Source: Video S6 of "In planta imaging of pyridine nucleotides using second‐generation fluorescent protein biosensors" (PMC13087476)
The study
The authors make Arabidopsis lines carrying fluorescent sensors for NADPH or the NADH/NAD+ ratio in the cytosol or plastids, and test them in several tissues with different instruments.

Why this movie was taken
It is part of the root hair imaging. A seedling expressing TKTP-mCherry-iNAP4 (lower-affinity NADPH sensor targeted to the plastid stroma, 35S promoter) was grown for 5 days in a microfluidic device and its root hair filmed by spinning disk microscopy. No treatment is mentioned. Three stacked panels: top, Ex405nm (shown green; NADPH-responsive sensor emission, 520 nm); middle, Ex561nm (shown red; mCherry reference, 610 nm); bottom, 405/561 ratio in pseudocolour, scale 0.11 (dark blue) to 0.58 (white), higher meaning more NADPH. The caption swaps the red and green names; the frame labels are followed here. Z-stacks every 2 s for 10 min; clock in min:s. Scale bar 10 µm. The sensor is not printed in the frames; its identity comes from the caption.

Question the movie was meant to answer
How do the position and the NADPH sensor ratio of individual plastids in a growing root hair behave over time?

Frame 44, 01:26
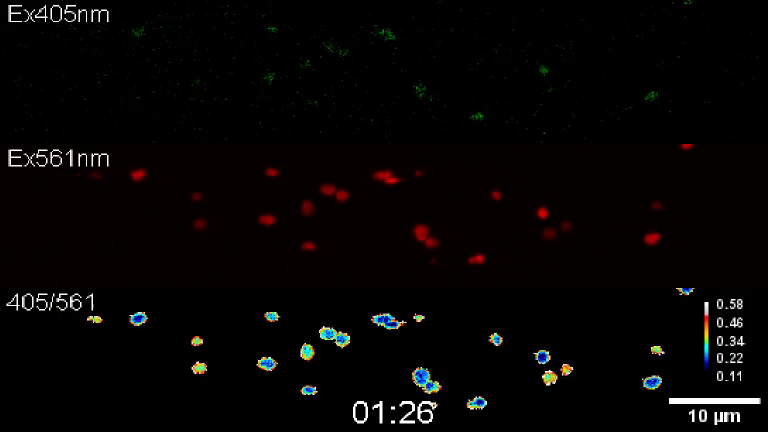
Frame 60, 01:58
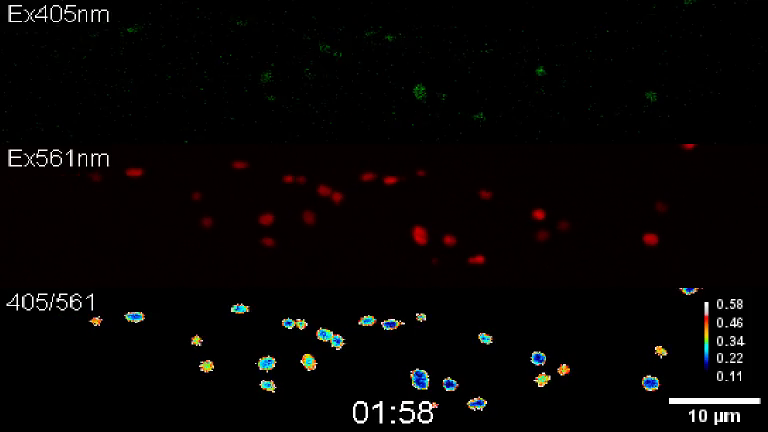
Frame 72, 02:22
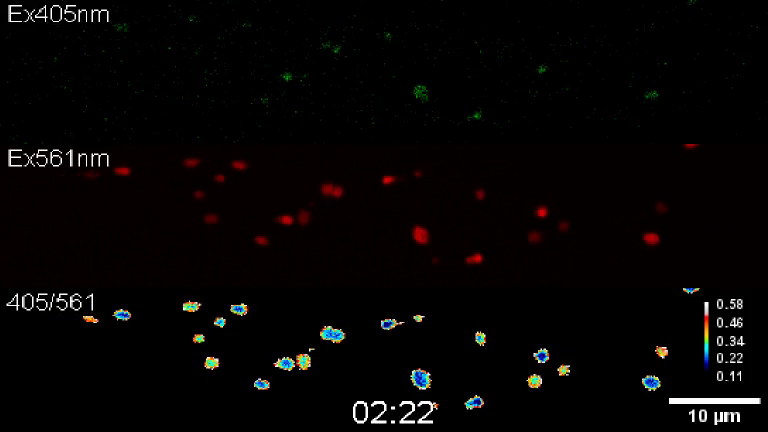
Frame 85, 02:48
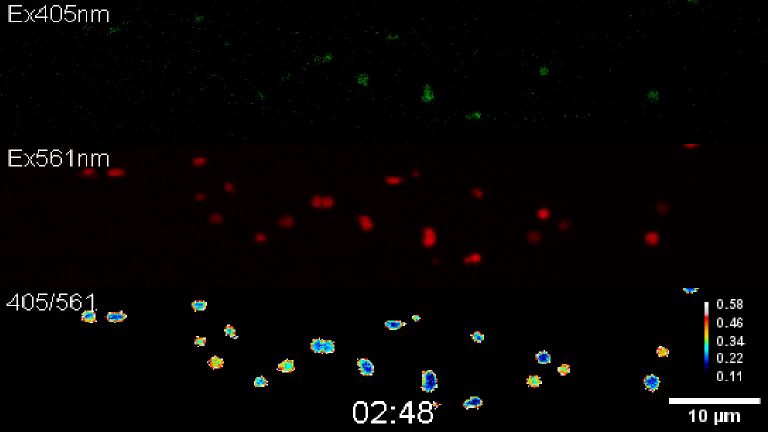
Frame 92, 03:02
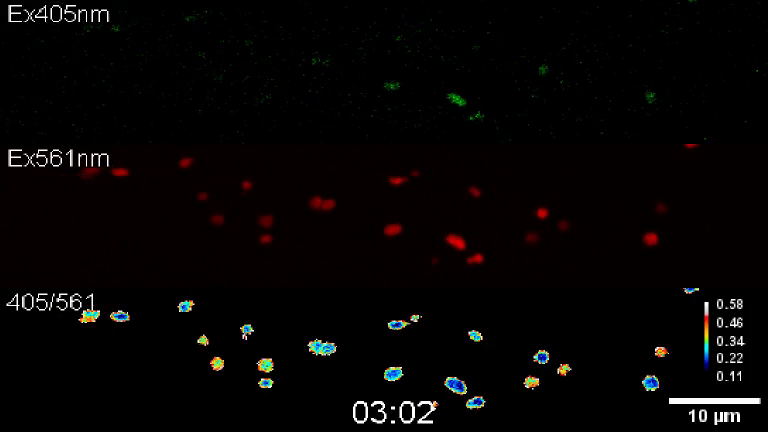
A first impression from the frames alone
A stromule-like tail on one plastid switches sides, and the plastid later makes a short return trip in the tail's direction. Seen: from about 01:24 to 03:24 this plastid has a thin extension or a row of isolated signal spots toward the faint body. These appear in the ratio mask and, in several frames, as a faint mCherry smear. The two are nearly bridged by 03:08-03:24. From about 05:42 a spur instead points the opposite way. Near 08:16 the plastid sits about 2 µm displaced in that second direction with the spur leading, and by 08:34 it is back beside the faint body. Established: stromal sensors fill stromules, and stromules can align with cytoskeleton. Inference: a thin stromal tubule may be pulled, or may hold the plastid and return it. The notes mention stromules only as unseen possibilities. A blurred neighbour or movement during the z-stack could look the same.

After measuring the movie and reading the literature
A root-hair plastid with a short flexible tail
One root-hair plastid really shows a thin dim tail, first on one side and minutes later on the other, and later darts about 3 µm away and back, but tests for the tail pulling or holding it came out against that, and similar return trips occur in other plastids that were not chosen for having a tail.

What does not hold comes first. The suggestion that the tail pulls the plastid, or holds it and returns it, failed the two tests this movie allows. Tail direction does not predict the next movement: 57-61% of steps go toward the tail, no more than circularly shifted data give (p about 0.3). No link is visible while the plastid returns (frames 251-255), although an artificial tail at a quarter of the earlier strength would have stood out. Markers for envelope, cytoskeleton or ER, and raw slices, are not available, so the cause of movement is untested.

What is seen, in one plastid of one movie, is a real tail. In the stretched mCherry panel a thin dim extension runs from the body toward a small faint neighbour from about 01:26 to 04:00. It is two to four times as bright as parallel lines. The isolated ratio spots are this line flickering across the display mask. It lasts for minutes with little body movement, so it is not a motion ghost. Its length rises when the body backs away, and its tip moves less than the body, but the tip also partly follows the body, which speaks against a firm anchor. A separate dim plastid is not excluded.

From about 04:02 to 05:14 the tail is barely or not visible. The plastid then moves beside the faint body, and from about 05:26 a spur points the other way. So 'switches sides' is better read as one protrusion lost and another appearing.

The return trip is real: 3.4 µm at its peak at 08:22 and back by 08:34. The spur leads outward but the return runs against it. A weak line at 08:16-08:18 may be a remnant link or compression. The faint neighbour is no fixed post, since it shifted about 1.4 µm earlier.

Return trips are not special to this plastid. The automatic criterion finds eight events in this movie, seven of them in six other tracks, eight in the iNAP1 hair and none in the SoNar hair. By eye, at least four of those seven and two or three of the eight in iNAP1 are clearly single plastids; the others are crowded.

The paper reports forward and backward plastid movement but not this tail in the passages searched, and Figure 5H ends before the excursion. Stromule anchoring and stromule-directed movement are documented in leaf epidermis. What remains new is only the root-hair setting.

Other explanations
Rival 1: the tail pulls or holds the plastid. For: tip steadier than body; the plastid ended beside the faint body the first tail had pointed at, docked by frames 164-170; spur leads the excursion (1 of 1 excursion of this plastid by the criterion); weak line at frames 249-250. Against: tests 1 and 2; the return runs against the spur; the faint body itself moves. About 10%.
Rival 2: a separate small dim plastid or blurred neighbour. For: faint small plastids exist, a brighter end-spot is seen at frames 52-58, and the plastid starts in a cluster. Against: the line is continuous with the body, changes length and disappears. No envelope marker, so not excluded. About 17%.
Rival 3: motion during the z-stack. Against: tail seen for over two minutes in the mCherry channel alone with little movement. May contribute to the spur at frames 248-251. About 3%.
Rival 4: mask or compression artefact. The isolated ratio spots are a mask effect, but the mCherry line is real. The weak line at frames 249-250 could be compression.

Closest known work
Nearest: PMC5815851 (opened, passages). Stromules extend and retract along microtubules in both directions, anchor on actin, and chloroplasts move in the stromule's direction, also without immune induction. Same: protrusion and body movement, proposed anchoring. Differs: N. benthamiana leaf epidermis, many events with cytoskeleton markers; here one root-hair plastid in which the direction link was not found. Left as new: only the setting, a stromule-like tail on an Arabidopsis root-hair plastid changing sides.
PMC10726010 (opened, passages): stromules pulled out and quickly retracted when plastid-ER contact breaks. It cites Gunning 2005 on stromule tensioning and anchoring (title only, not opened).
PMC3953408 (abstract only): turnaround and bidirectional movement of mitochondria on actin in Arabidopsis root hairs; same cell type, other organelle.
Searches cover titles and abstracts of open papers only; no root-hair case came up.

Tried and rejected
Two tail detectors over all plastids flagged 25-74% of plastid-frames, mostly elongated or touching bodies, so no tail rate can be given; angle readings of the first measure at frames 87-160 are unreliable because the side with the faint body is masked. First tip tracker latched onto the faint body and was replaced. Stage drift as cause of the excursion: rejected. Tail-to-movement link: rejected by circular shift. Tether on the return at a quarter or more of the earlier tail strength: rejected with injected controls. Event count corrected after viewing: some automatic events are crowded or swapped tracks. NADPH ratio of the tail not pursued: its pixels lie at the mask threshold.

